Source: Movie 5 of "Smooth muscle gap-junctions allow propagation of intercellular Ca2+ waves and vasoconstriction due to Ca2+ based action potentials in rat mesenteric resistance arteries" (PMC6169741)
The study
The authors isolate segments of rat mesenteric artery about 3 mm long, depolarise one end with brief local KCl pulses, and record smooth muscle calcium along the segment and force at both ends, to study how signals in the vessel wall relate to contraction.

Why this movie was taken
It tests two drugs on an artery whose endothelium was removed by rubbing. The artery is loaded with fluo-4 (greyscale, brighter when calcium rises) and imaged by spinning-disc confocal at 23 °C. Labels mark the focal delivery tip at the downstream end (T1, left), the upstream end (T2, right) and the bath flow (right to left). The tip delivers 1 s pulses of 60 mM KCl. First the bath holds 1 µM BayK 8644 (L-type calcium channel activator); later 10 mM TEA (potassium channel blocker) is added, as the labels show. Images were acquired at 33-70 per second in the study; this movie's frame interval is not stated, and the first and last frames show no clock or scale bar.

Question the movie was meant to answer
Where along the artery does calcium change after a KCl pulse at T1, and does this differ between BayK 8644 alone and BayK 8644 plus TEA?

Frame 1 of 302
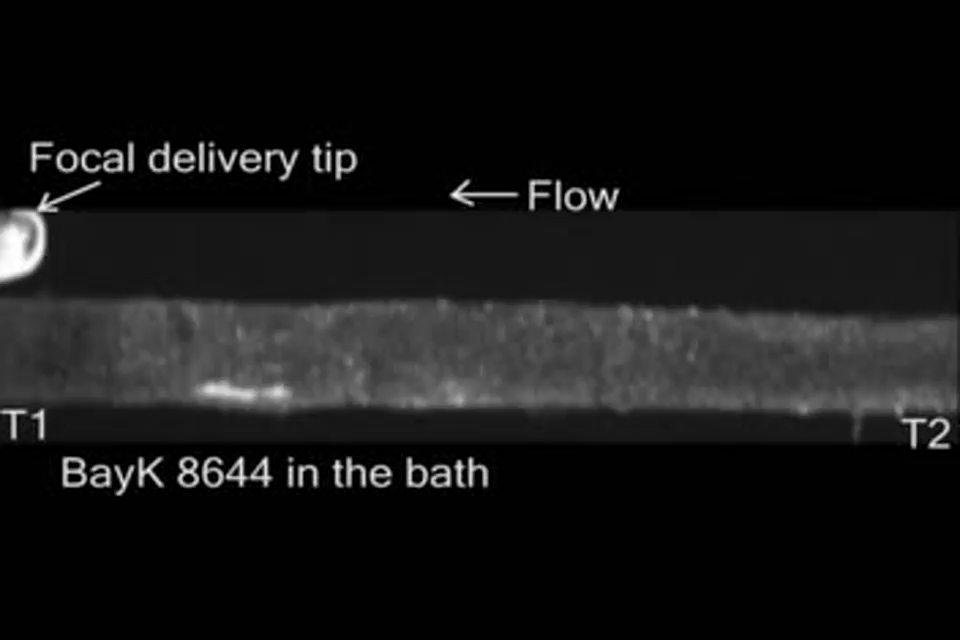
The wall of this small artery is mainly smooth muscle cells wrapped around the vessel and, in arteries like this, electrically coupled by gap junctions. Depolarisation opens their L-type calcium channels, calcium enters and the cells contract; potassium channels oppose this by pulling the membrane back toward rest. The endothelium, normally a low-resistance path for current along the vessel, has been rubbed away, so any long-distance signal must probably travel through the muscle itself. A KCl pulse at T1 should depolarise the local cells, while bath flow from T2 toward T1 carries the potassium away from the rest of the segment. A calcium rise far upstream would therefore point to conduction rather than KCl spread. BayK 8644 favours L-type channel opening; adding TEA later tests whether potassium channels normally keep the response local.

At present the muscle appears to be at rest despite BayK 8644: fluo-4 is dim and fairly even from T1 to T2, with no raised zone beside the tip, although one frame cannot exclude ongoing small fluctuations. The bright streak near T1 runs lengthwise, unlike circumferential muscle, so it may be an adventitial or damaged cell holding excess dye or calcium; later frames can show whether it changes.

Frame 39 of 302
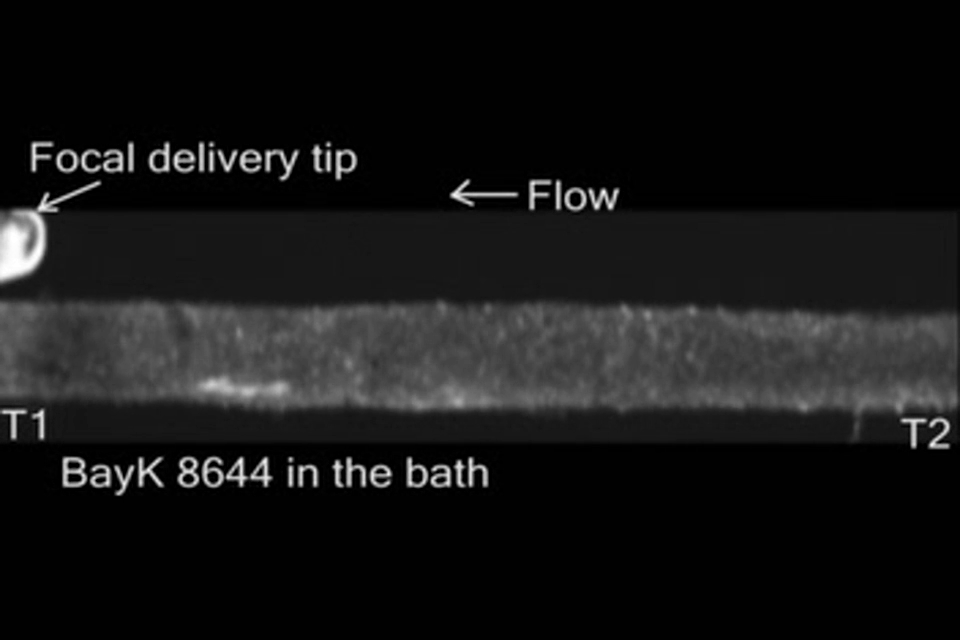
The KCl pulse raises calcium only in the muscle at T1, and that muscle contracts slightly. Fluo-4 there starts to brighten two to three frames after the KCl label appears (frame 10), peaks around frame 19 and is fading but still above its starting level now. The most direct explanation is that potassium depolarises these cells and opens L-type channels primed by BayK 8644. The slow decline probably reflects lingering depolarisation, prolonged channel opening and the time needed to pump calcium out.

The calcium rise is more than half of resting fluo-4 beside the tip but falls steeply with distance and is lost within about the first tenth of the visible segment; nothing travels toward T2. Flow probably keeps the KCl downstream, while any current spreading through gap junctions apparently decays before it opens enough calcium channels farther along. Open potassium channels could shunt that current, which TEA should test, but poor coupling would look the same here. Small subthreshold depolarisation would be invisible to fluo-4. The lengthwise streak does not brighten with the pulse, so it is unlikely to be part of the muscle response.

The vessel's T1 end narrows by about 5% after the calcium rise, both borders moving inward, while muscle toward T2 keeps its width. The narrowing extends somewhat past the bright zone, perhaps because contracting cells pull on their neighbours.

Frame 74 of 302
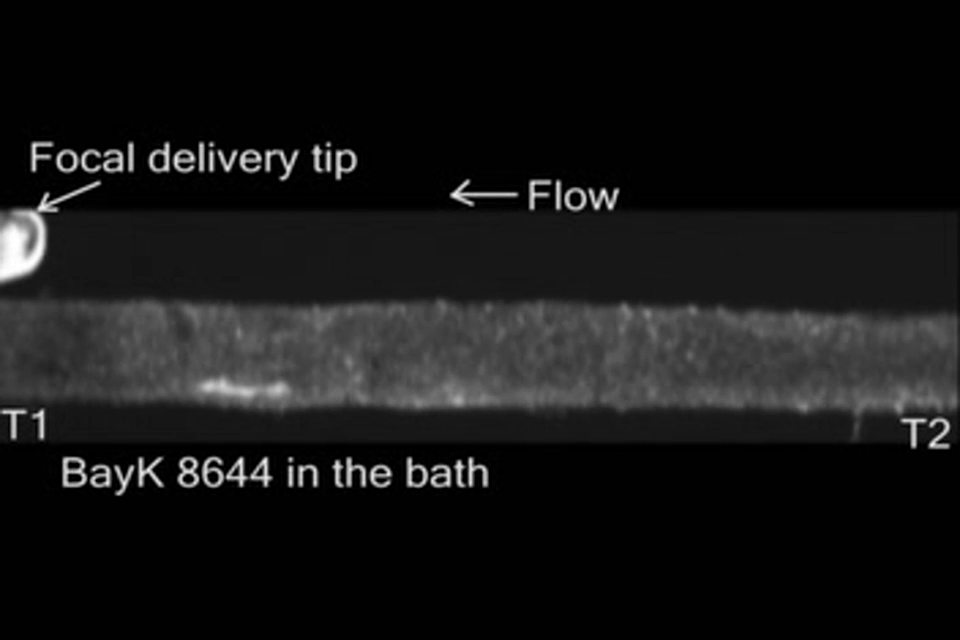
The muscle at T1 finishes recovering its calcium after the pulse. Its fluo-4 signal continues the slow fall already under way and is back at its level before KCl by the end of the interval. With flow carrying the potassium away, the cells have probably repolarised and their L-type channels closed, so calcium pumps and exchangers can clear what entered. BayK 8644 prolongs channel opening, but here it does not lock the cells into a lasting calcium rise, which suggests that potassium channels still bring the membrane back toward rest.

The slight contraction outlasts the calcium: the T1 end is narrowest around frame 50, when fluo-4 has lost most of its rise, and has only partly widened again now. Myosin activation and cross-bridge detachment probably reverse more slowly than calcium.

The muscle between T1 and T2 shows no delayed rise or travelling wave; its small changes in brightness are no larger than frame-to-frame flicker. So even with primed calcium channels, the local response neither regenerates nor recruits distant muscle. This fits a potassium-channel brake but still does not exclude weak coupling between cells. The recovered calcium signal provides a baseline for the TEA test.

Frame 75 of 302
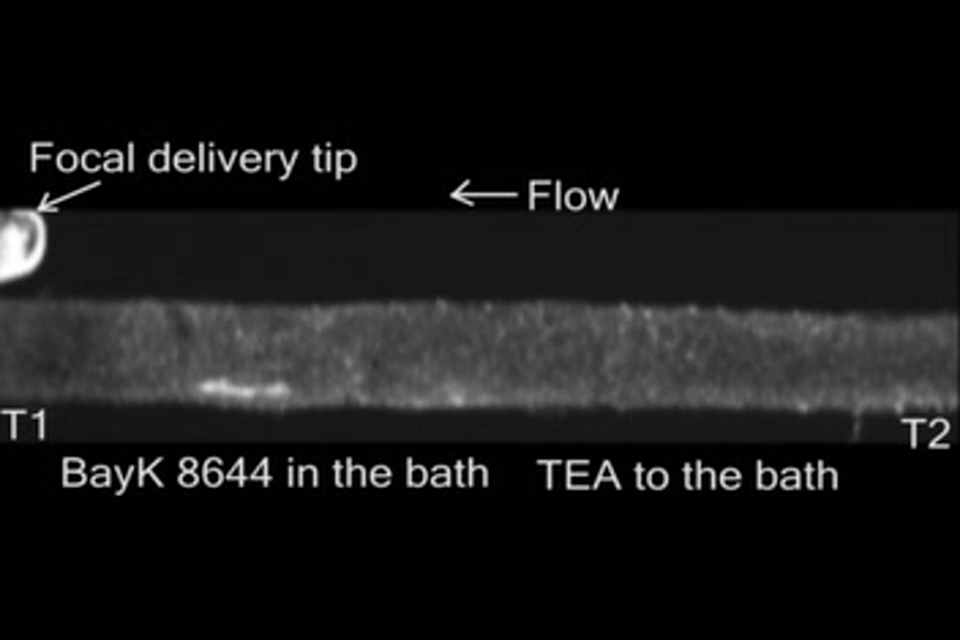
The muscle has not visibly responded to TEA yet: the label announcing it has just appeared, and fluo-4 stays as dim and even from T1 to T2 as one frame earlier. The same small bright spots persist along the wall, so no cells have been newly recruited. The artery therefore meets TEA from its recovered, resting state.

At 10 mM, TEA is known to block large-conductance calcium-activated potassium channels and many voltage-gated ones. Losing these should let the cells depolarise more easily, and raise membrane resistance so that current leaks away less as it passes between coupled cells. L-type channels primed by BayK 8644 could then start to regenerate the depolarisation from cell to cell. A calcium rise might even begin without KCl, so activity before the next pulse is worth watching for. One frame is probably too short for the drug to reach and block the channels, so this stillness says nothing about its effect.

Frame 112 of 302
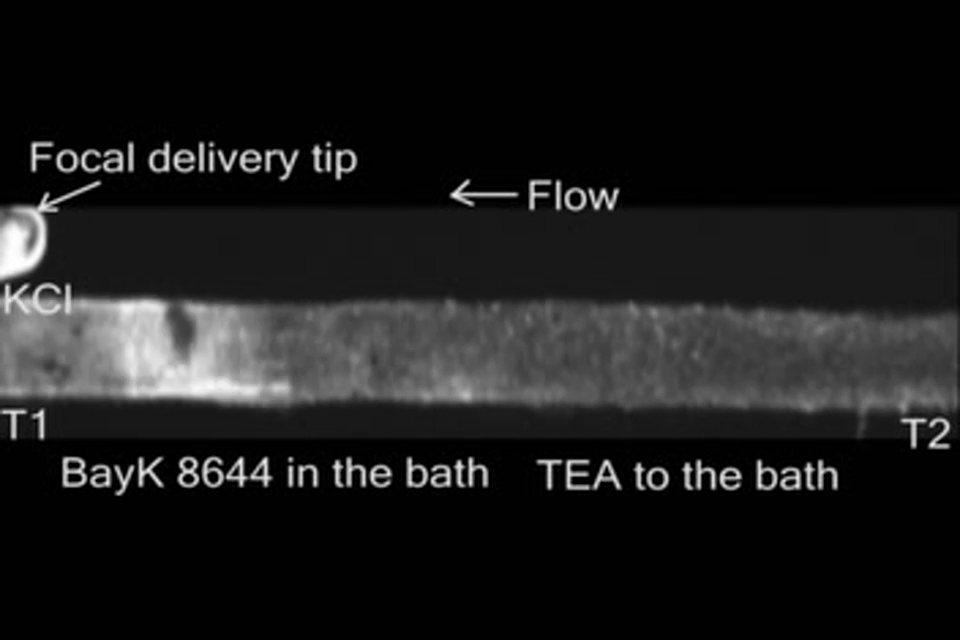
TEA has turned the muscle's response at T1 into a stronger and wider one. With TEA and BayK 8644 but no KCl, the cells stayed quiet in the frames shown, so losing potassium channels did not by itself trigger a visible calcium rise. The view jumps slightly between frames 97 and 98, so two recordings are probably joined there; activity in the gap, and how long TEA had acted, cannot be known. The KCl label appears at frame 108, fluo-4 at T1 jumps from frame 110, and the rise now passes the dark band where the first response stopped, fading out around the upstream end of the lengthwise streak.

Because flow should sweep potassium the other way, the added reach probably reflects current passing between coupled muscle cells. With TEA-sensitive channels blocked, less current leaks away and L-type channels can reinforce the depolarisation. This favours a potassium-channel brake over absent coupling, although some local KCl spread remains possible. The dark patch stays dim amid responding muscle, so it probably holds damaged or poorly loaded cells, and is not a barrier across the wall.

Muscle farther toward T2 is still at baseline; this single frame cannot tell whether the front is advancing or has stopped.

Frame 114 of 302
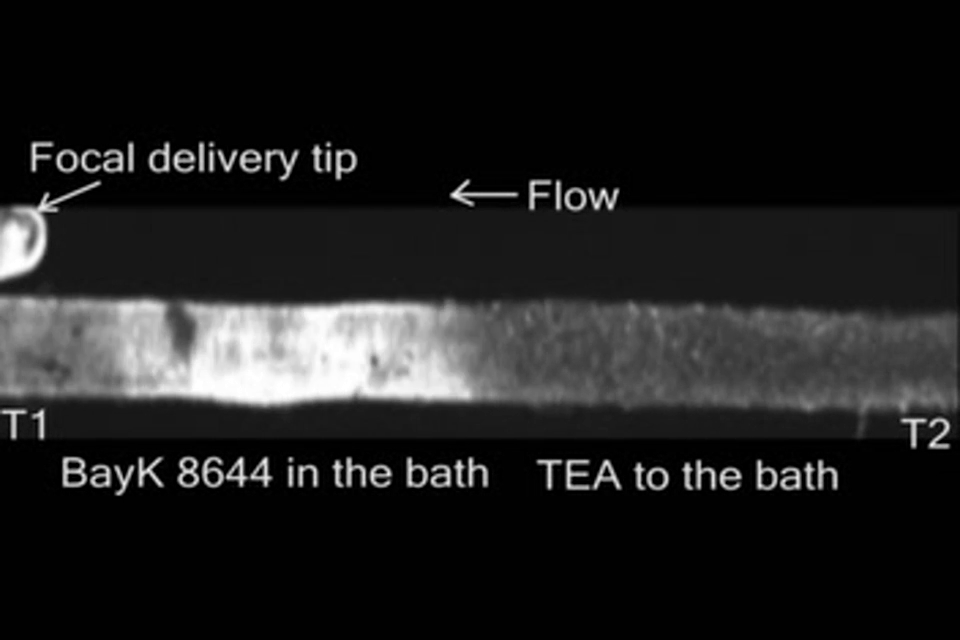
The muscle is now carrying a regenerating wave of calcium toward T2, so the edge seen in the last note was a moving front. Over two frames the front advances in roughly equal steps, each about a tenth of the visible segment, and newly recruited muscle becomes as bright as, or brighter than, muscle at T1. Passive current would weaken with distance; here each stretch of cells probably fires its own L-type channels, and the inward current depolarises its coupled neighbours, with TEA removing the potassium current that stopped this before.

The KCl label is already gone and the wave runs against the flow, making KCl spread unlikely. A chemical calcium wave passed between cells is usually slower, but without a frame interval speed cannot exclude it. The front also crosses muscle without endothelium, so the muscle itself probably carries the signal.

Muscle beyond the front is still at rest, and the wall has not visibly narrowed: the calcium rise precedes any visible contraction.

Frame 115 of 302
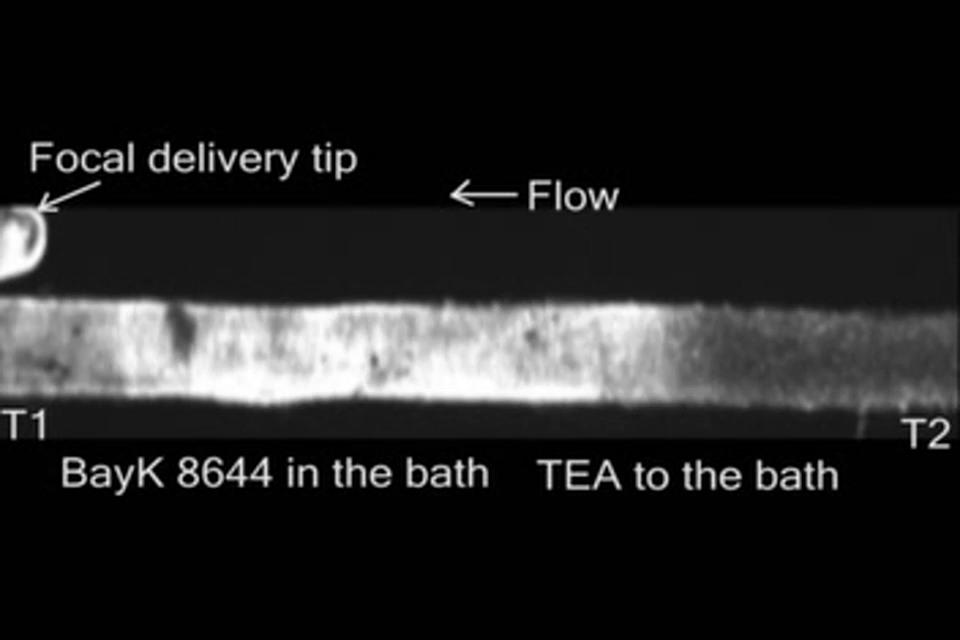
The muscle keeps regenerating the calcium wave toward T2, and the front is now moving faster: it crosses about a fifth of the visible segment in one frame, roughly twice the earlier step, although uneven frame spacing could exaggerate this. Muscle that was dim one frame ago is now nearly as bright as muscle the wave reached earlier, so the signal is not weakening with distance. That fits L-type channels, primed by BayK 8644 and freed from potassium current by TEA, firing in each stretch of coupled cells. A front that speeds up against the flow is hard to explain by KCl spread or by a diffusing messenger.

The muscle at T1 meanwhile fires again: after dimming slightly, its fluo-4 steps up by about a tenth from the tip to the dark patch, while the first wave is still on its way to T2. The KCl label has gone, so some potassium may remain, or TEA may leave these cells depolarised enough to reach threshold once more.

The front runs almost straight across the wall, as expected if cells around the circumference are recruited nearly together. Small dim spots behind it are probably poorly loaded or unresponsive cells that the current bypasses. Muscle near T2 is still resting, and no clear narrowing is visible yet.

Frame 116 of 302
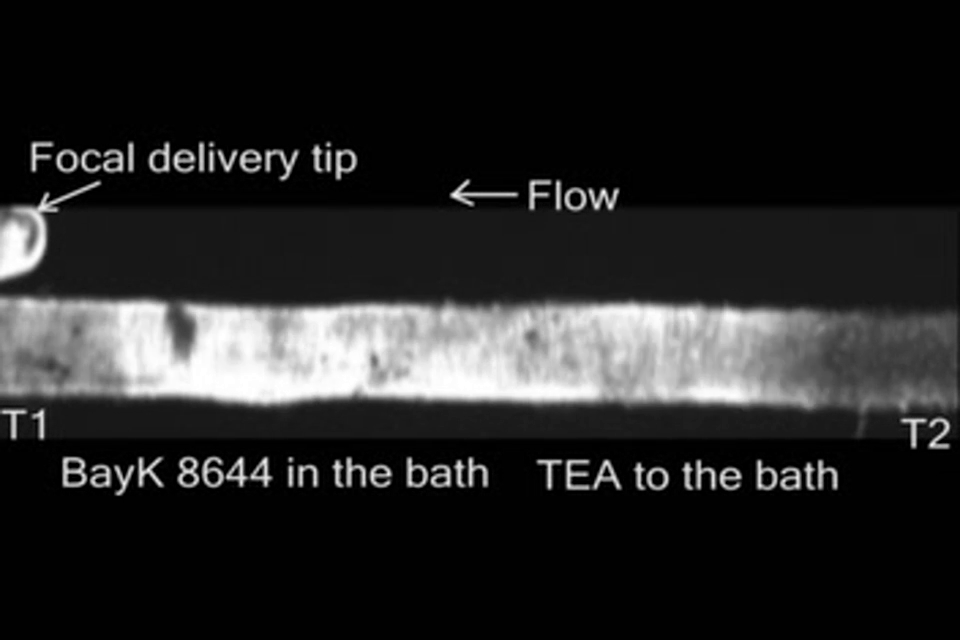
The muscle wave now occupies most of the segment and is closing on T2. The front gains about another sixth of the visible length in this frame, close to the previous step, so the speed-up noted earlier has levelled off rather than continued. Newly recruited muscle shows narrow stripes running across the vessel, the orientation of circumferential smooth muscle cells, which supports the muscle itself carrying the wave.

The leading edge now fades gradually toward T2 instead of ending sharply. Cells there are probably still early in their calcium rise, since L-type channels have only just opened and fluo-4 needs time to report the entry. Weaker channel activation near T2 could look the same, and the next frames should separate the two.

The second calcium rise, which began at T1 one frame ago, is now brightening muscle around the dark patch. It follows the first wave in the same direction, so the repeat probably also conducts rather than staying local. The last stretch before T2 is still near rest, and the wall has not clearly narrowed.

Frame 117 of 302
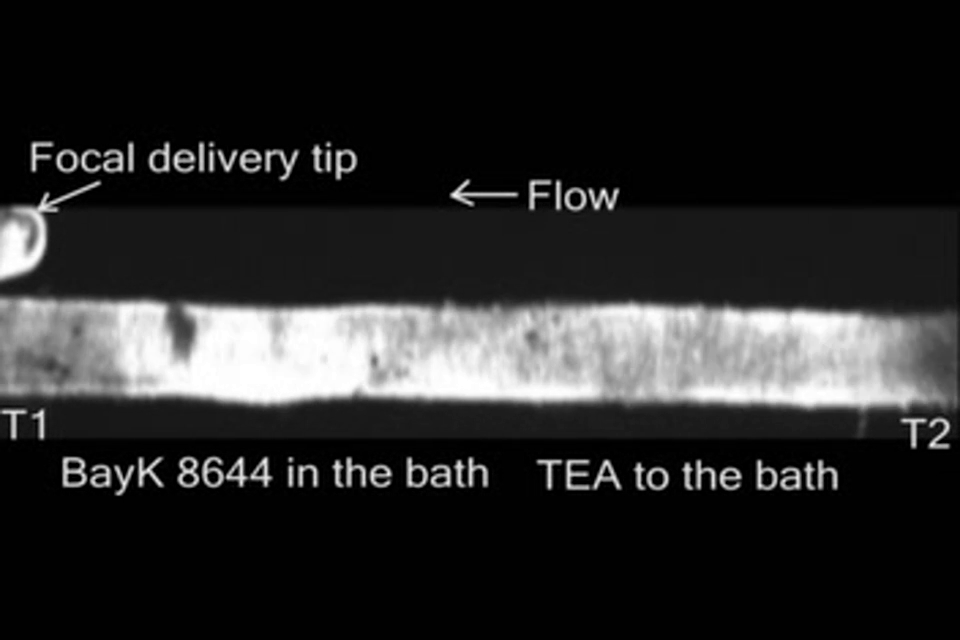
The calcium wave has recruited nearly all the muscle up to T2. The cells that formed the faint leading edge one frame ago are now about as bright as muscle behind them, so they were early in their rise, not weakly activated. This supports each stretch of muscle firing its own L-type channels at full strength, even far from the KCl. The bright, crosswise stripes of circumferential muscle cells now extend almost to T2, where only a short graded edge remains.

The front gains about a tenth of the visible segment, less than in the last two frames. Conduction may be slowing near T2, but the graded edge makes its position uncertain.

Behind it, the second calcium rise has moved on past the dark patch to about a third of the way along, while muscle it has already passed begins to dim. A band of fresh brightening that advances like this fits a second conducted action potential better than continued calcium entry everywhere, although the near-saturated signal makes its size unreliable. Any narrowing of the wall is still slight, consistent with contraction lagging behind calcium.

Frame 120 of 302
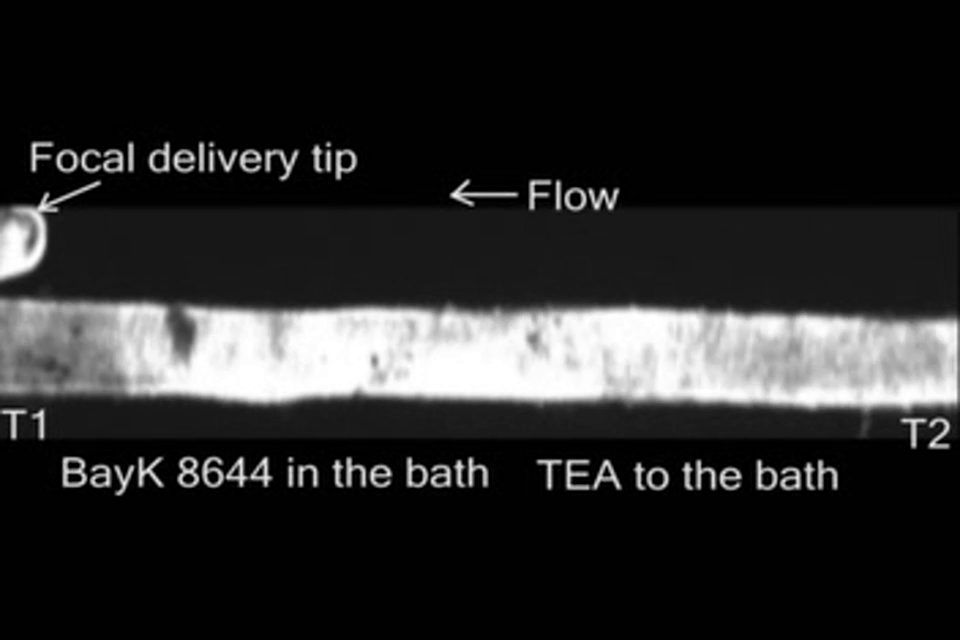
The calcium wave has reached T2, so a brief depolarisation at T1 has recruited muscle along the whole visible segment. The last dim cells become bright across the full wall within one frame, at frame 118, with no sign that conduction fails at the far end. This is a clear contrast with BayK 8644 alone, and supports TEA-sensitive potassium channels as the brake that kept the response local.

Behind it, the muscle conducts the second calcium wave. Its front passes the middle and is now about three quarters of the way to T2, advancing in steps like those of the first wave, about five frames behind it. A second L-type action potential running through coupled cells, with TEA limiting repolarisation, would explain this; store release could add to the rise, and near-saturation hides its true size. Muscle at T1 stays less bright and is already dimming, and muscle near T2 has not yet shown this second rise.

Contraction is beginning along the wall: both borders edge inward and the vessel is about 5% thinner than two to four frames earlier, at T1 as well as in the middle.

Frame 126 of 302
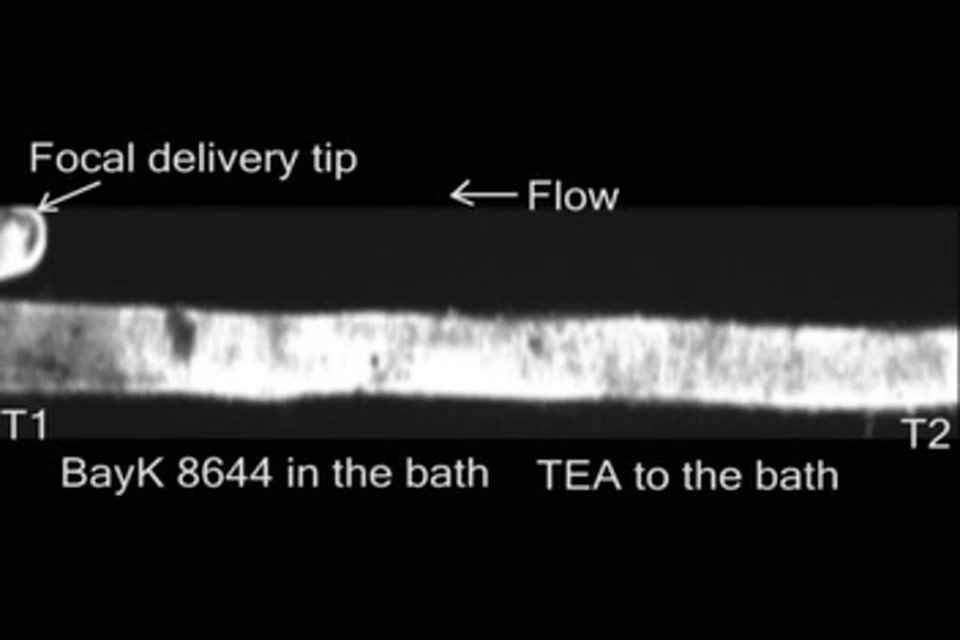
The second calcium wave sweeps through the remaining muscle and reaches T2 within two frames. Its edge moves toward T2 about as fast as the original wave, and each stretch brightens abruptly, as expected of another action potential opening L-type channels again. Close to T2 fluo-4 ends higher than after the first wave, so the second calcium load adds to the first.

The muscle then rests: fluo-4 dims gradually everywhere over the next four frames, and the crosswise stripes reappear from the middle to T2, so calcium removal probably begins to exceed entry as channels close or inactivate. The middle of the segment is still near saturation in places and could hide part of its fall.

The muscle now contracts clearly along the whole segment. Both borders contribute, the upper one more, and the vessel is a tenth or more thinner than when the first wave reached T2, slightly less so at T1. The narrowing follows the calcium wave by several frames, as expected if calcium must first activate myosin through calmodulin and myosin light chain kinase.

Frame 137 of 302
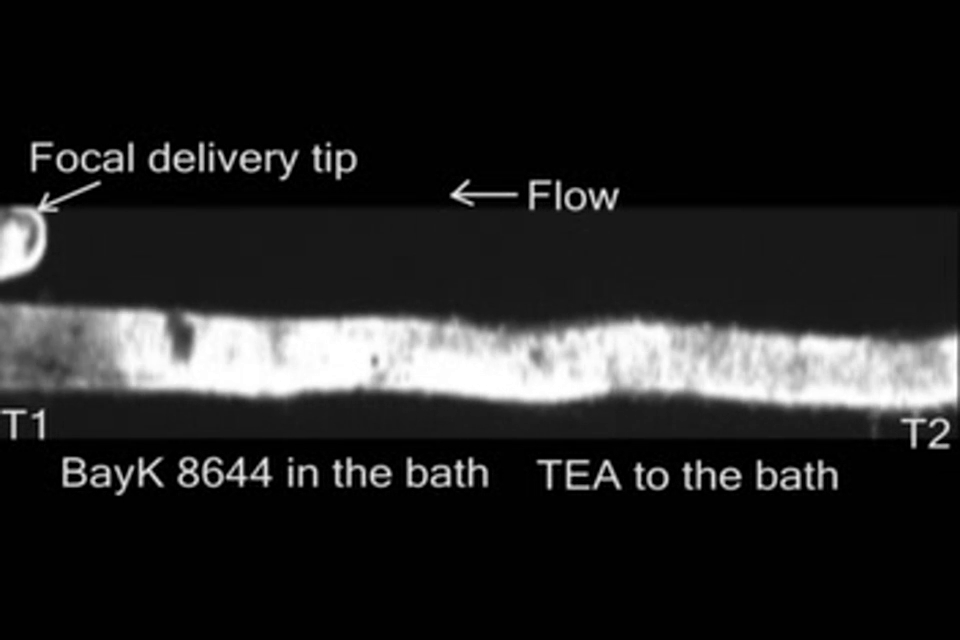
The muscle fires a third time, and this wave runs the other way. It starts near T2 around frames 127-128, lights up the stretch to the middle within about three frames, continues past the dark patch and is now entering the muscle at T1, with each stretch brightening in turn and then fading. Conduction therefore works in both directions along the muscle. The wave takes roughly half as long again as the first to cross the segment and its rise is smaller toward T1, probably because the cells have just fired and are not fully recovered.

A start near T2 means that KCl at T1 did not set off this wave directly. Upstream cells may have fired by themselves with potassium current blocked and L-type channels primed, or the second wave may have re-excited them from beyond the visible end. The study's other recordings favour self-firing as possible: an artery with intact endothelium in the same drugs produced repeated waves from T2 to T1 without KCl. Store release could contribute.

Contraction deepens everywhere. The vessel is now a fifth to nearly a third thinner from the middle to T2 and roughly a sixth thinner at T1, and the midsection curves as well as tightens, probably from uneven force along the wall. Force therefore seems to build through successive calcium waves, since myosin activation decays more slowly than each one.

